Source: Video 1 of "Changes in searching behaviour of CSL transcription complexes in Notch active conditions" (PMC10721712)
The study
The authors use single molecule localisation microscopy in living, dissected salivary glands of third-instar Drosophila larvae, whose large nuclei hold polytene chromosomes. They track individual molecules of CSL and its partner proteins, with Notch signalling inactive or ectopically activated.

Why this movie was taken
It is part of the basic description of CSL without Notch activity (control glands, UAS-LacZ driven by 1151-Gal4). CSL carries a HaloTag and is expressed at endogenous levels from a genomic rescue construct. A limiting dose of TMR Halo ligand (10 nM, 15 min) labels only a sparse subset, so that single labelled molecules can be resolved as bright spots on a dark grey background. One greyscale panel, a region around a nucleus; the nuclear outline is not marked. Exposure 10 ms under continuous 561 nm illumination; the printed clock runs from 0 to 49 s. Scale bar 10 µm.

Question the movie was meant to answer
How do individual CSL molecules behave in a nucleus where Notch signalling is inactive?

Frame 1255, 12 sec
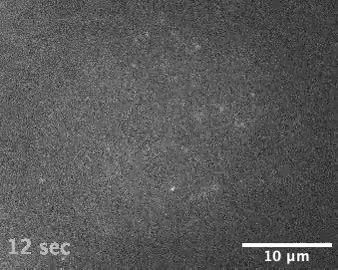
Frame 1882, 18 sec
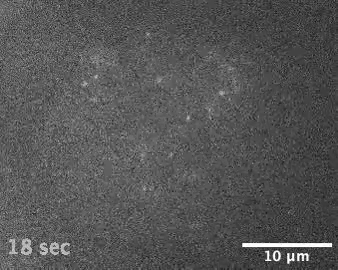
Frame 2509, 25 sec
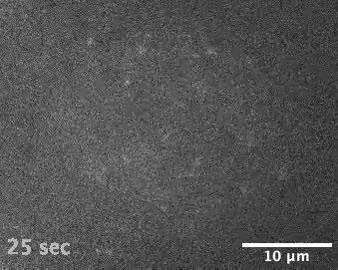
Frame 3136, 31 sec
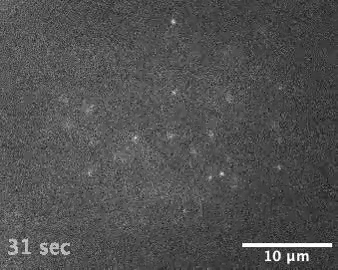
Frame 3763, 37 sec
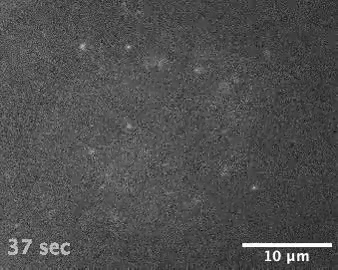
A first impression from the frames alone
Some CSL is locally mobile: too slow for free diffusion, too mobile for one fixed site, and kept within 1-2 µm. Seen (notes, 0.09 s sampling): three bright molecules move about 0.3-0.4 µm per 0.09 s, yet each stays within about 1-2 µm for about 1.3-1.6 s. Established: a freely diffusing nuclear protein would normally leave such a region or the focal layer much sooner, while a tightly bound factor follows the much slower chromatin. Inference: CSL without Notch may explore a local chromatin territory by repeated weak contacts, or be caged between chromosomes. This would be a search mode distinct from binding and free diffusion, and a plausible step for Notch to alter.

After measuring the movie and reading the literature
Slow-roaming CSL molecules fit ordinary slow diffusion
Three CSL molecules roam within 1-2 µm for more than a second, but none of the three stays closer than a random walk with the same steps would, and the source paper already describes an 'exploratory' CSL population between bound and free.

CSL is the DNA-binding protein through which Notch controls genes. The first reader noticed molecules that move between samples yet stay local for over a second, and proposed a caged or weak-contact search mode. The decisive tests, 10 ms tracking and free HaloTag, could not be run: every ninth frame was available and no such movie exists.

The motion is real. Of 152 tracks of at least eight detections, 51 were mobile; permuting frame order left no long tracks. In the three named places, mean steps were 0.29, 0.34 and 0.20 µm and spans 1.56, 1.69 and 1.20 µm, though the third identification is uncertain. Mobile tracks are commoner for CSL than for histone H2AV at the same thresholds (51/152 against 9/89; 33/111 against 2/73).

The inference to confinement is the weak step. In 0 of 3 named molecules was the path more compact than the same steps in random directions (p=0.45, 0.77, 0.90). A 0.3 µm step per 0.09 s predicts about 1.3 µm of wandering in 1.5 s. Simulated free walks gave similar spans, and real tracks did not last longer, given an assumed focal depth.

Some measurements go the other way. Pooled mobile tracks backtrack (f(180/0)=1.83), their alpha of 0.79 is too low for one free diffusion rate, and 12 of 51 are unusually compact against 6-10% expected. Backtracking persists at longer lags in the Notch-On movies, which localisation error alone would not give. The second CSL Notch-Off movie shows less (1.24; 11%). Mixed rates, bind-and-release and weak trapping each explain part; I cannot separate them. Cages of 0.3 µm would mostly be detected, but cages near 1 µm would not (17% of tracks).

The paper already covers the idea. It defines four CSL states without Notch, including an 'exploratory' one (27.5%, 0.078 µm²/s), reports backtracking, and finds it stronger near bound clusters even without Notch. Its trapping scale, measured with Notch on, is 100-150 nm. By step size, two of the three named molecules lie nearer its 'free' state and the third nearer its exploratory state. The group's 2018 study had named an intermediate state possibly confined by chromosomes and another of non-specific contacts. Figs 3 and S2, on E(spl)-C, were read by caption only.

Verdict: the motion is seen; confinement and its cause are untested for these molecules; the general idea is in the source paper. Low interest.

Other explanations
1. Local trapping (about 15% for the named molecules; some is likely in the pool). For: f(180/0) at lag 1/lag 3 is 1.83/1.51 here, 1.75/2.08 CSL Notch-On, 1.22/1.80 Hairless, 1.82/2.00 Mastermind (16 tracks); it does not fade with lag in the last three, unlike localisation error. Compact tracks 24% here and 28% Notch-On. The paper's D3+D4 angles: 1.586 Notch-Off, 1.868 Notch-On. Against: 0 of 3 named; V3 1.24/1.26 and 11% compact; no MSD plateau. Power: simulated cages of radius 0.3 and 0.5 µm reach p<0.05 in 80% and 39% of tracks, 0.75-1.0 µm in only 17%, so a cage of about 1 µm cannot be excluded.
2. Bind-and-release switching within a track (likely contributes). For: A slows; two-state simulation f 1.83. Against: its alpha is 0.91, and only 6% of its tracks are compact; dropping tracks with many tiny steps leaves 11 of 41 (27%) compact here. The authors rejected two states by model selection.
3. Mixed D plus localisation error (likely contributes). For: with 0.09 µm error, f 1.78 and alpha 0.79. Against: immobile spots imply about 0.05 µm, and 0.06 µm gives f 1.35.
4. Splicing of molecules (about 10-15% for a given track, higher for C). For: neighbours in a check. Against: permutation null 0, but this tests chance linking, not local swaps.
5. Drift (<2%). Against: immobile spots at overlapping times, such as frames 838-1018 and 1792-2071, have Rg 0.07 µm.

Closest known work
Nearest, PMC10721712 (the source, opened): same protein, tissue and idea, quantified on 72,980 Notch-Off trajectories; its trapping scale is 100-150 nm, measured in Notch-On.
PMC5855320 (opened by keyword), Gomez-Lamarca 2018: 10 ms tracking of Su(H)/CSL in the same glands, Notch-Off; intermediate states F2 (0.50 µm²/s, 'confined by obstacles (e.g., chromosomes)') and B2 (0.22 µm²/s, non-specific chromatin interactions). The first reader's two explanations are already in print; the tag differs (mEOS).
PMC10575952 (opened by keyword): p53 alternates rapid diffusion and compact sampling at about 100-300 nm; free HaloTag shows low backtracking. Different factor and cells.
PMC4095940 (opened by keyword): P-TEFb is a compact local explorer (alpha 0.6), c-Myc is not. Different proteins.
Search results only, not opened: PMC10954219, PMC11787368.
Left as new: only an untested cage of about 1 µm.

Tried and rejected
Chance linking: 0 long tracks in permuted frames. Linking gate 5/7/9 pixels: mobile tracks of at least 10 detections rise 17/30/39, so the count depends on the gate. Detection threshold 5/6/7: mobile share 34%, 30%, 30%. Confinement of A-C: 0 of 3. MSD plateau: none to 0.72 s. Lag-3 angles: 1.51 with an interval including 1 here, but backtracking persists in Notch-On CSL, Hairless and Mastermind. Removing tracks with many tiny steps: 27% compact here, 9% in V3, so the excess does not repeat in the second CSL Notch-Off nucleus. Single-D free diffusion for the whole pool: rejected as too simple. Could not be run: 10 ms tracking, free HaloTag, DNA-binding mutant, depth.

